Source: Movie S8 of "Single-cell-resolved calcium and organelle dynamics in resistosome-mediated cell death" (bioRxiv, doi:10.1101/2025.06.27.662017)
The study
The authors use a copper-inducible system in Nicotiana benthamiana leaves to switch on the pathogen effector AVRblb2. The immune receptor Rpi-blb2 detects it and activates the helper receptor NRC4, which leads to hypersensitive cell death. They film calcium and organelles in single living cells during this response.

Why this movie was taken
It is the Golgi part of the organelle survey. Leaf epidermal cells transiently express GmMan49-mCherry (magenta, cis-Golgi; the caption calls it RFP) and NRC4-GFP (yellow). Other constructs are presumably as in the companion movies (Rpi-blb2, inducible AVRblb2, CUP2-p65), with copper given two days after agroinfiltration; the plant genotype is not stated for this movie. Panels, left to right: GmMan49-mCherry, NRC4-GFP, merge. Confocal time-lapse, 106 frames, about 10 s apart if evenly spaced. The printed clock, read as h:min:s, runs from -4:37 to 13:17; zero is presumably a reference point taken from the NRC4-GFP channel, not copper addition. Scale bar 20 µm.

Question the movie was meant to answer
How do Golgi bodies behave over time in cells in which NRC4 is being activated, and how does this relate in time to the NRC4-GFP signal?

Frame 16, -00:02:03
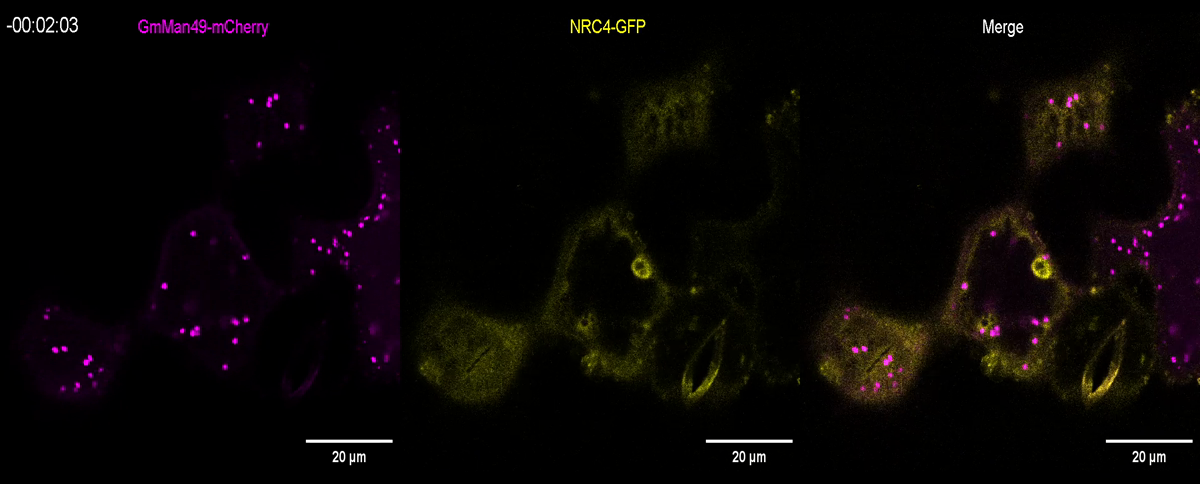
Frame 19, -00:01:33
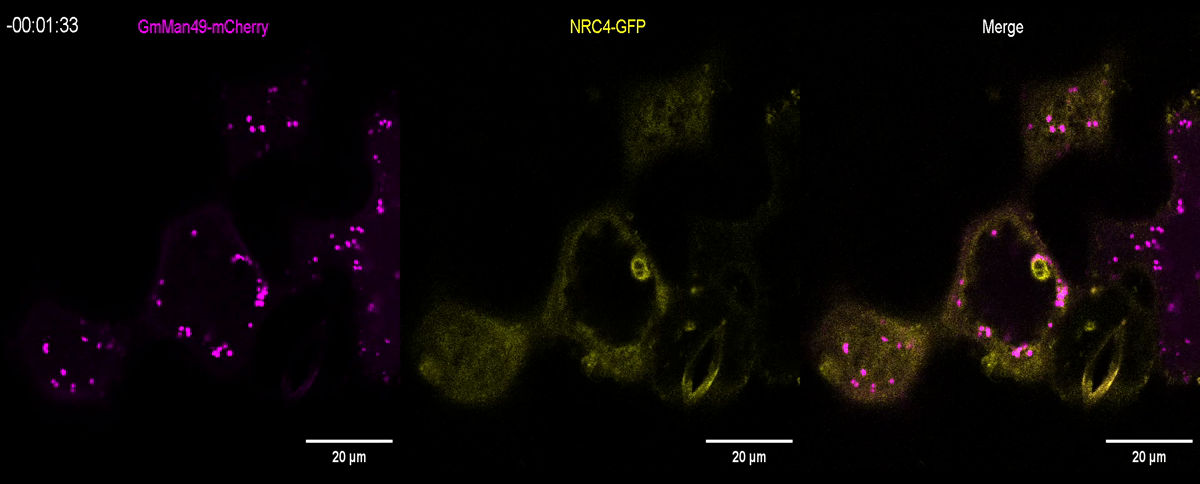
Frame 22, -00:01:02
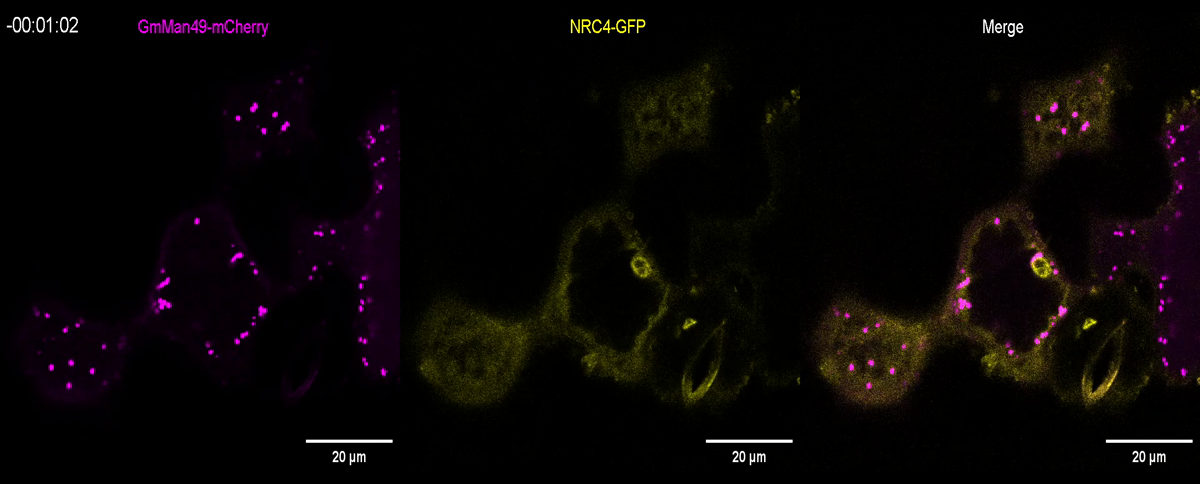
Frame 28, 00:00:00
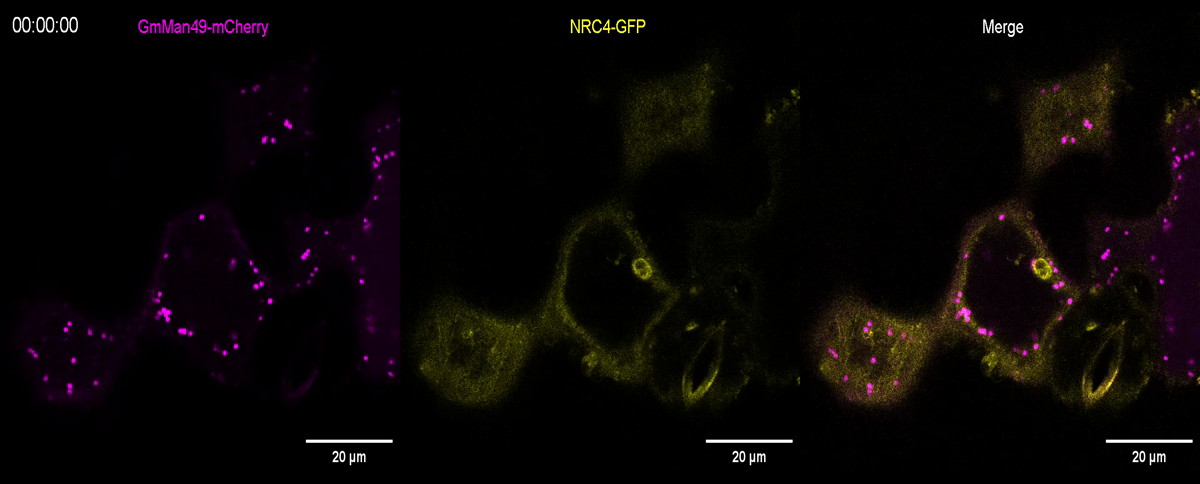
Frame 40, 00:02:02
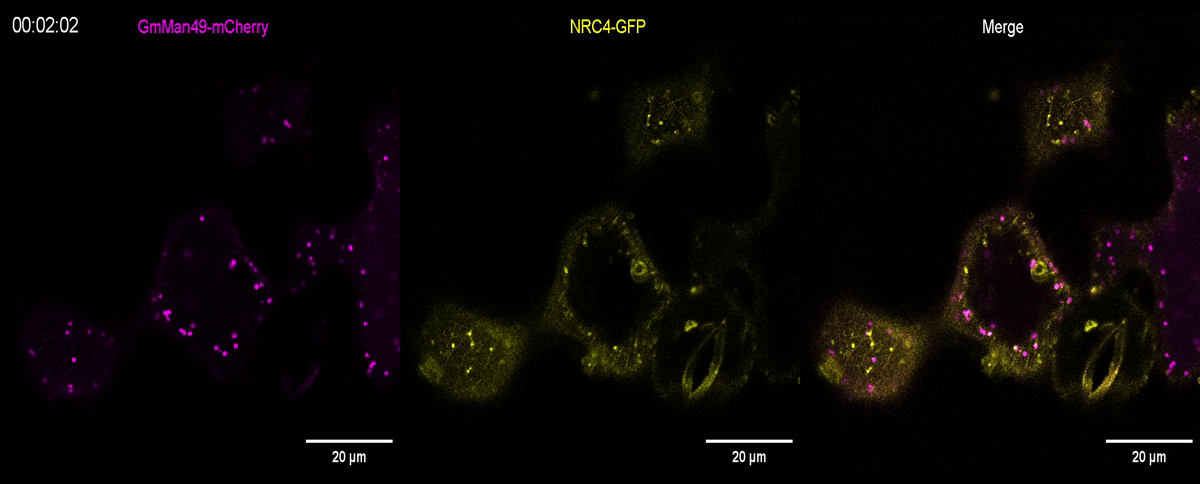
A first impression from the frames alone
Golgi transport stops almost together in three cells, before NRC4 puncta are visible in any of them and despite their staggered appearance. Seen: stacks still regroup at about -0:41, barely move from -0:31 to -0:20 and are fixed by zero in all three cells. Puncta follow at different times: the first spot at 0:00 and several by 0:10 in the left-hand cell, 0:20 to 0:40 in the central cell, 0:41 to 1:01 in the upper cell. The lag from arrest to puncta is therefore not constant, which is unexpected if visible puncta cause the arrest cell by cell. Inference: arrest may follow small undetected resistosomes or a calcium signal shared between cells, with puncta a later consequence. The reference zero therefore lies just after transport failure.

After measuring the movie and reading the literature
Golgi stop together; receptor clusters appear later, staggered
In one filmed event, Golgi bodies in three regions of dying leaf tissue, probably lobes of one cell rather than three cells, stopped within about ten seconds of each other, while visible immune-receptor clusters appeared later and at different times in each region.

First, the limits. This is one event in one Golgi movie. Whether the regions are one cell, and what stops the Golgi, could not be tested directly: there is no membrane, calcium or actin channel. The one other movie able to test the stagger did not repeat it.

When NRC4 is activated, Golgi stacks stop and NRC4 clusters appear. The first reader proposed that three cells stop together although clusters come at different times, so visible clusters cannot be the local cause.

The timing holds in 3 of 3 regions. Fitted Golgi arrest is at -35.5, -36.2 and -34.3 s with overlapping intervals. Clusters follow at mean midpoints +13, +36 and +62 s; per-cluster medians give the same order, although central and upper are not separated (p=0.11) and clusters within a region are not independent. The movie is not frozen and focus is steady at the event.

'Three cells' is probably wrong. A wide neck joins left and central, and a faint isthmus joins central and upper, in both channels. GFP/RFP is 2.2-5.0 in all three against 0.24-0.45 in the one neighbour, with about twofold spread inside regions. One lobed pavement cell is the simplest account, and simultaneous arrest then needs no signal between cells. The surviving contrast is cell-wide arrest followed by clustering that differs by region; part may reflect different views of the cortex.

Other movies support the order but not the contrast. Arrest precedes clusters in S7 and S9. In S9, however, block stall times span -479 to -145 s and cluster onsets -68 to +74 s, so arrest was the more spread, with the caveat that blocks mix cells.

The paper already reports Golgi arrest before clusters and infers resistosomes before visible ones. It states 2-3 min; its single-region kymograph looks nearer 0.5-1 min, as I measure. A text search found no regional or neighbour comparison; several figures remain unopened.

One unplanned lead: the neighbouring low-NRC4 cell slows around frames 27-35 and recovers (7-pair correlation 0.76 in its lobe against at most 0.25 elsewhere; 0.65 against 0.38 in its strip). The strip began slowing slightly before the arrest, single-pair values reach about 0.6 again later, and S7 showed no such pause in a non-adjacent patch. Spontaneous pausing is not excluded.

Decisive test: membrane marker, calcium reporter, Golgi and NRC4 together, scored per lobe and in bordering cells, over many events.

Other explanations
1. Three cells synchronised by an intercellular signal (0.2). For: the right-hand cell slows around the same time. Against: continuity and similar expression ratio of the three regions; the right cell recovers.
2. Puncta stagger produced or enlarged by detection (0.35 as a contributor). For: left and upper are grazing cortical views, central is a mid-plane ring; upper is about 30% dimmer than left; puncta outside the plane are unseen. Against: half-rise is scaled to each punctum's plateau; left and upper have the same kind of view yet onsets do not overlap.
3. Focus, frozen-frame or display artefact for the arrest (below 0.03): right cell keeps moving, no repeats, sharpness flat.
4. Local resistosomes too small to see cause arrest: not separable here; the paper's membrane enrichment at calcium onset favours it.
5. Light damage stops streaming (0.05): the right cell under the same scan recovers.
6. The stagger is peculiar to this cell (0.4): Movie S9 did not show puncta more spread than arrest.

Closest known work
Nearest and only paper opened: the source preprint 10.1101/2025.06.27.662017. Same: Golgi arrest before puncta; functional resistosomes inferred before puncta. Left as new: regional puncta stagger after a common arrest, a shorter lag than the text states, and a neighbour's transient slowing, each n=1.
Seen only as search openings, not opened, so leads rather than tests: PMC5140269 (calcium-mediated actin reset, reversible within minutes, mammalian cells); PMC12187931 (wound calcium waves in Arabidopsis roots); PMC10410763 (helper NLR resistosomes at plasma membrane); PMC4591342 (myosin-driven streaming in N. benthamiana). None of these openings mentions Golgi arrest with NLR clustering.

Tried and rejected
No calls remained at revision, so these needed tests were not run: following stacks across the necks, cell-by-cell masks in S9, better lobe boxes in S7, and neighbour Golgi in a second movie. S9 by block went against the stagger. S6 calcium by block returned nothing past threshold and is uninformative. S5 was only viewed. Within-region position trends of puncta onset were weak, rho -0.45 to -0.02: no front shown. S7 lower-right was contaminated by the scale bar; the lower-left, non-activating and non-adjacent patch showed no pause. Two early half-rises in a check (left -41 s, central -61 s) were dropped by the stricter filter of; I took them for noise but did not check each by eye. A first upper-central profile missed the bridge and was replaced by transverse profiles.

